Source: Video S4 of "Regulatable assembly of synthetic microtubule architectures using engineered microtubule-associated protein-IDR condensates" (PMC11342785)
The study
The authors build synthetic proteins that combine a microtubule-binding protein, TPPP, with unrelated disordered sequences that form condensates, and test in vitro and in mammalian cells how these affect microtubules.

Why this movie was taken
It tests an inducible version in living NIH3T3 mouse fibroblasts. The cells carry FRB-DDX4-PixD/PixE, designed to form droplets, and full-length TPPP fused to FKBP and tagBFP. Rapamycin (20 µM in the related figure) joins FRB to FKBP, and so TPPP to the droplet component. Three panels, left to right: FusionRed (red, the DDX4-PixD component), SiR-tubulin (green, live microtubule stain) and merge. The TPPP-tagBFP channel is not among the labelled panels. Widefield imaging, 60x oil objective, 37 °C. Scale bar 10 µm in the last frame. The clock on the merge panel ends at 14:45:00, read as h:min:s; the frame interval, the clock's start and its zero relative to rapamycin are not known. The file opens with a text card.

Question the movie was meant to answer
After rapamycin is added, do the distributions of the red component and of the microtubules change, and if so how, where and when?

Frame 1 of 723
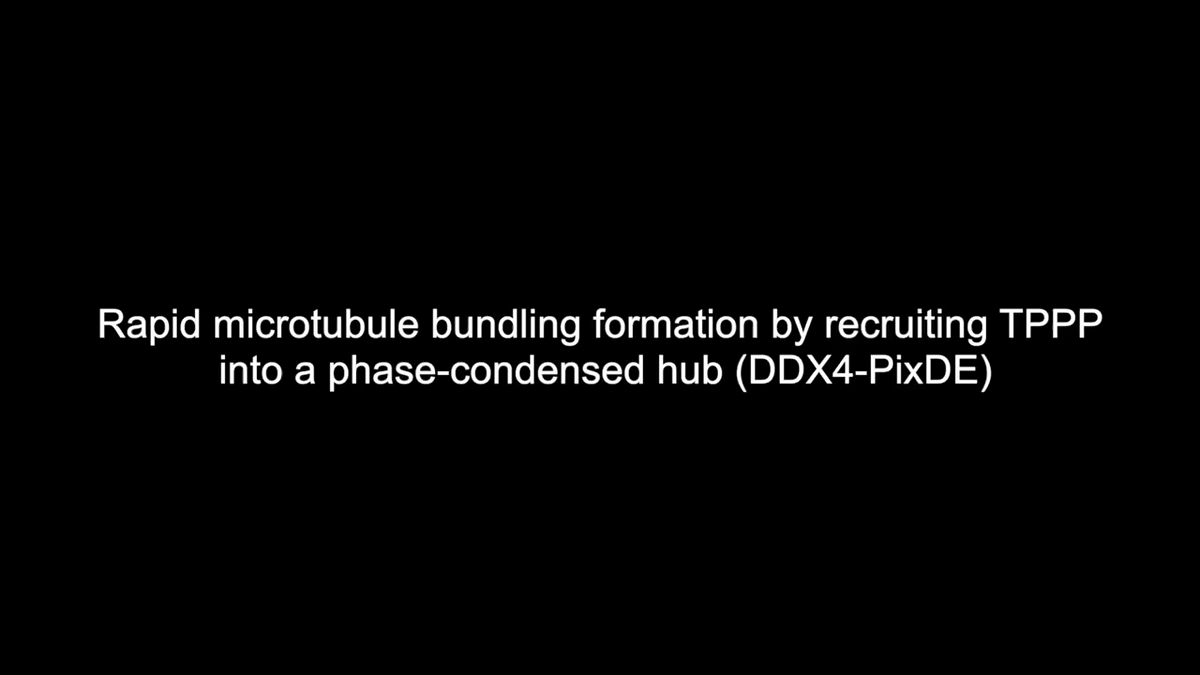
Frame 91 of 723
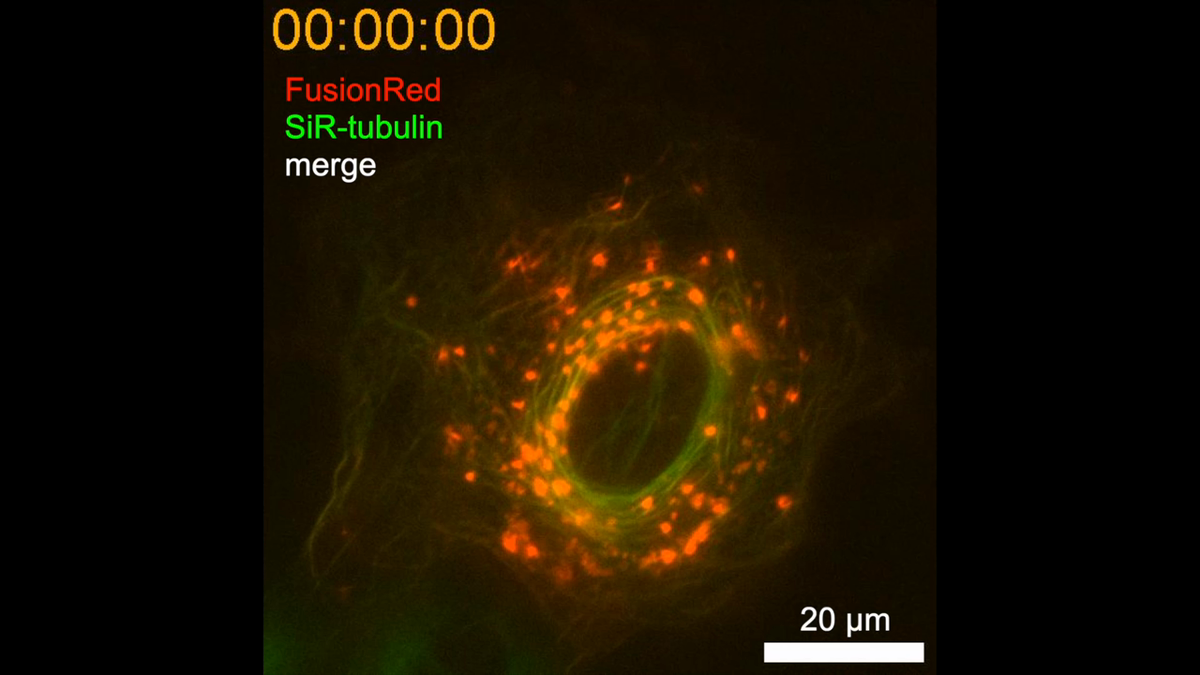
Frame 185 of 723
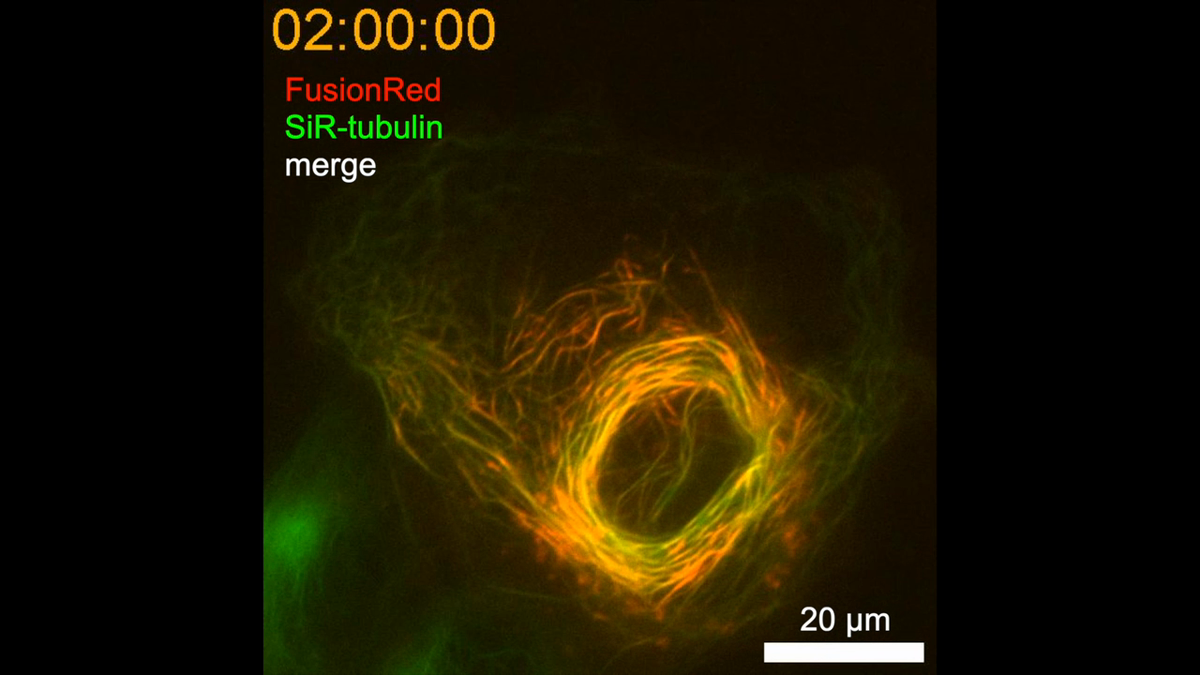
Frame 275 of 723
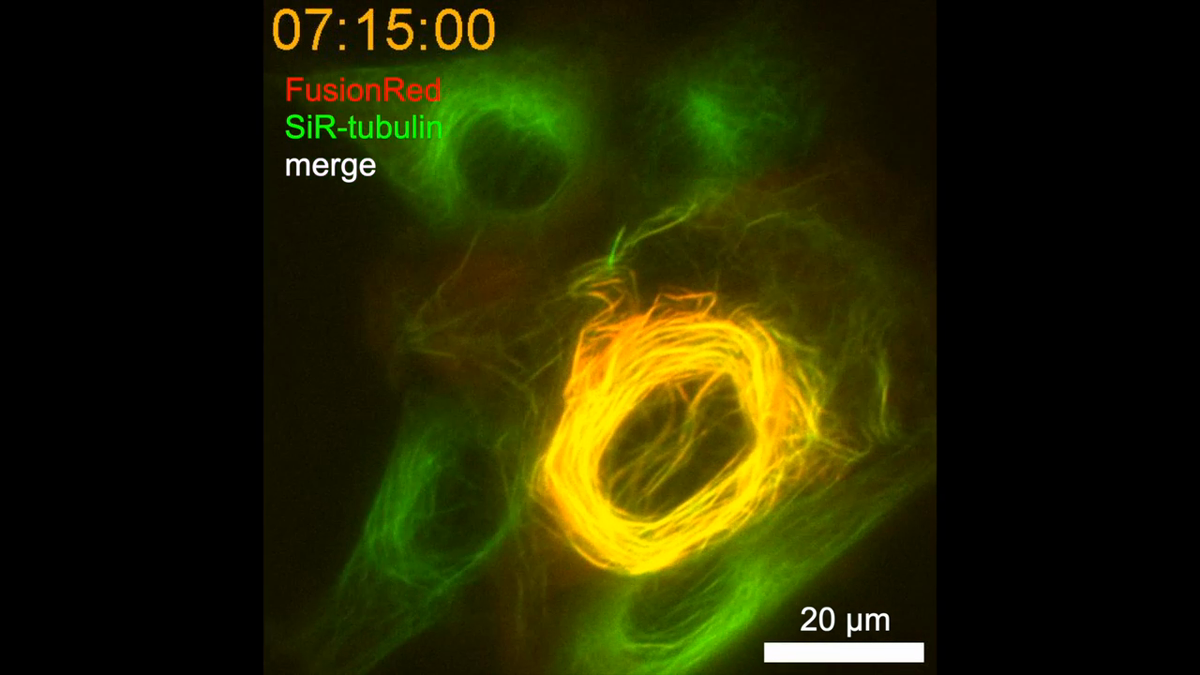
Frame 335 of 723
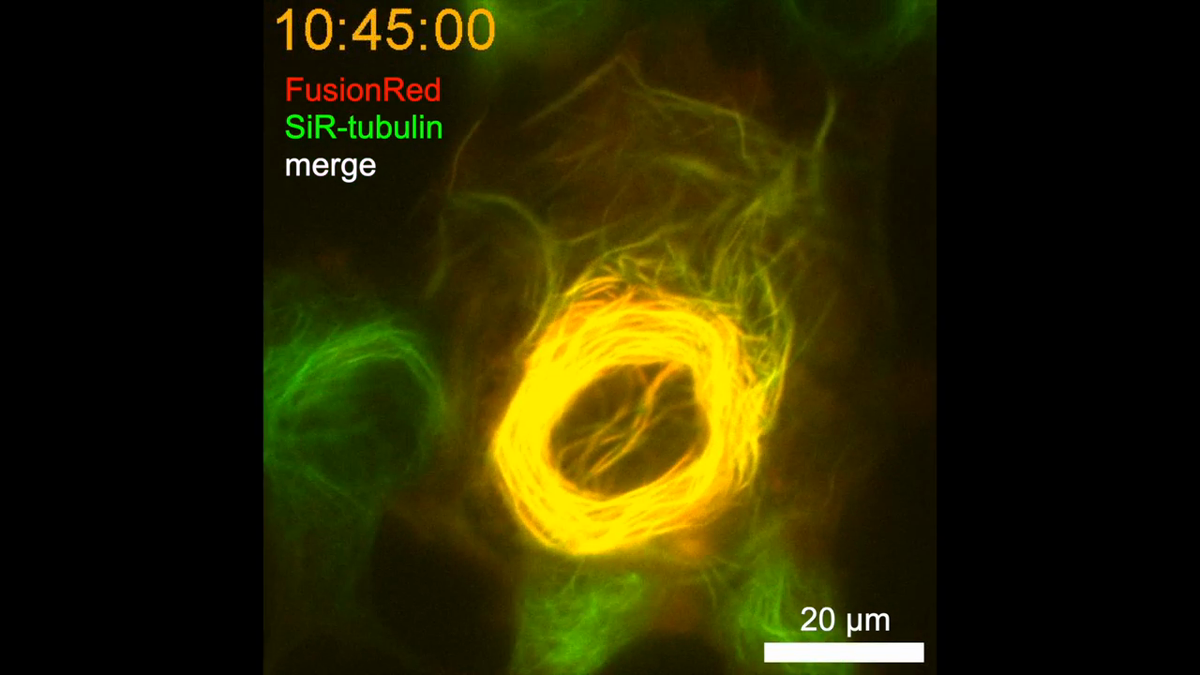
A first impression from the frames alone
Droplets drain along neighbouring filaments and do not remain as a hub. Seen: between 00:00:00 and 00:45:00 round FusionRed bodies are replaced at many of the same sites by wedges, streaks and rods following filaments, while the ring keeps its layout. The title card describes TPPP being recruited into a hub, but here the hub material spreads onto microtubules. Inference: once linked to TPPP, scaffold-microtubule adhesion may outcompete droplet cohesion, a wetting transition. Dissolving and rebinding, or blue light separating PixD from PixE, remain possible; blue light alone would not explain the filament coating.

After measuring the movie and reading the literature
Linked droplets turn into streaks on microtubules
In one living fibroblast, round protein droplets turn into streaks along microtubules within 15-45 minutes of the start of the clock; the source paper itself reports this and calls it wetting, but the movie alone cannot tell spreading from dissolving and rebinding.

The movie cannot decide the mechanism. It has no image between 0 and 15 minutes, and no untreated control of this pair was found. The one spatial test I could run did not favour spreading: once filaments are matched for microtubule density, red gain at 15 minutes is nearly the same close to droplets and up to about 4.5 µm away (+14.5, +14.8, +15.3, +11.8), and the adjusted distance effect has no consistent sign over time. An apparent near-droplet excess in the raw data came mainly from microtubules being denser there.

What is seen is solid, in one cell at four time points. The scaffold starts as round droplets around a microtubule ring. Median aspect ratio of red bodies rises from 1.37 to 2.13 by 45 minutes, and round compact bodies fall from 56 to 25, 15 and 7. Total red is steady (0.98, 0.99, 1.01 of the start), so scaffold is moved rather than lost. After alignment on tubulin alone, 66 of 80 original sites still carry a red body at 15 minutes (82%, matched null 17%), and 41 of 80 at 45 minutes. Crops show wedges and forked streaks. The ring keeps its layout.

One of four other movies, S5 with the same pair, shows a similar but noisy change. Bright bodies stay mostly round with the weaker binder TPPP-CORE in S8 and in the PKA-regulated S7. These share the PixD/E scaffold, which argues against light alone, although their illumination may differ.

I put direct spreading at 0.55 and dissolution with rebinding at 0.38; a mixture is plausible. Persistent, lengthening bodies favour the first, the density-matched gain the second. That rapamycin recruitment can dissolve condensates is known from DisCo. 'Adhesion outcompetes cohesion' fits the CORE comparison but remains inference.

The finding is already in the source paper. Its text says hubs are the first sites of contact, that droplets deform within seconds and spread over microtubules within 15 minutes. Figure 5C is headed 'Droplets rapidly spread along MTs upon TPPP coupling', and its legend says wetting. The paper also discusses droplet formation outcompeting microtubule binding. The contrast with the title card therefore falls away. Related wetting is known in vitro.

What is left is a refinement: spreading is incomplete at 15 minutes in this cell, and its route is less settled than the word wetting implies. Seconds-scale imaging with a vehicle control would decide.

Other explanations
1. Droplets dissolve and scaffold rebinds to microtubules: 0.38. For: at matched microtubule density, gain hardly depends on distance from droplets to about 4.5 µm, which leans towards the first reader's own refuting result; 15 min is long enough for exchange; DisCo shows rapamycin recruitment can dissolve FRB-tagged condensates. Against: 66 of 80 sites still carry a red body at 15 min and the bodies lengthen rather than only shrink. A mixture of both routes is likely and cannot be split here.
2. Blue light separating PixD from PixE as main cause: 0.03. Imaging includes 488 and 405 nm lines, exposures for these movies not stated there. Against: bright bodies stay round in S7 and mostly so in S8, which share the PixD/E scaffold. Their illumination may differ, and in S7 the spot count falls from 114 to 49 with visible focus change.
3. Focus or drift: 0.02. Drift is real and removed; filaments stay sharp.
4. SiR-tubulin bleed-through into red: 0.01. Tubulin-bright neighbours are nearly dark in red (supplied sheets).
5. The same change without rapamycin: 0.01, not testable here; the figure marks 0 s as the start, with mostly round droplets at 3 s.

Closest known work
PMC11342785 (source; opened): same experiment, same finding, same word (wetting). Left as new: nothing in the phenomenon; only the measured incompleteness at 15 min and the density-matched test.
PMC13308056 (2026 preprint; passages read): condensates wet and bundle microtubules by capillary forces in vitro with BuGZ and TPX2; no inducible coupling, no such droplet-to-streak change in cells in the passages read.
PMC6959270 (TPX2; passages read): TPX2 coats microtubules then beads into condensates; related physics, opposite direction, in vitro.
PMC7985322 (DisCo; passages read): rapamycin recruitment dissolves FRB-tagged FUS condensates; precedent for the main rival, with no microtubules in the passages read.
PMC10367440 (MAP65/PRC1; passages read): condensates nucleate microtubule asters; the wetting passage found concerns glass.

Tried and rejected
My first version used the raw near-versus-far gain as evidence for local spreading; it is withdrawn because microtubule density explains most of it. Also dropped: distance analysis with filaments re-segmented in each frame; registration on the merge panel, where droplets leak into green and residual flow is 3-5 px (that version gave 89% site hits against 23% null and slight losses far away); merge red/green correlation, 0.79 to 0.87, inflated by the lookup table; the claim that red rises before tubulin, since tubulin near droplets also gains about 2 units at 15 min.
Results that cut against the reading: S5 aspect values are noisy, with one dip to 9% elongated; low-threshold aspect in S8 rises to 1.84 and at the higher threshold to 1.39, probably cell texture and moving edges. Searches for PixD/PixE droplets and for rapamycin relocation gave no closer precedent.

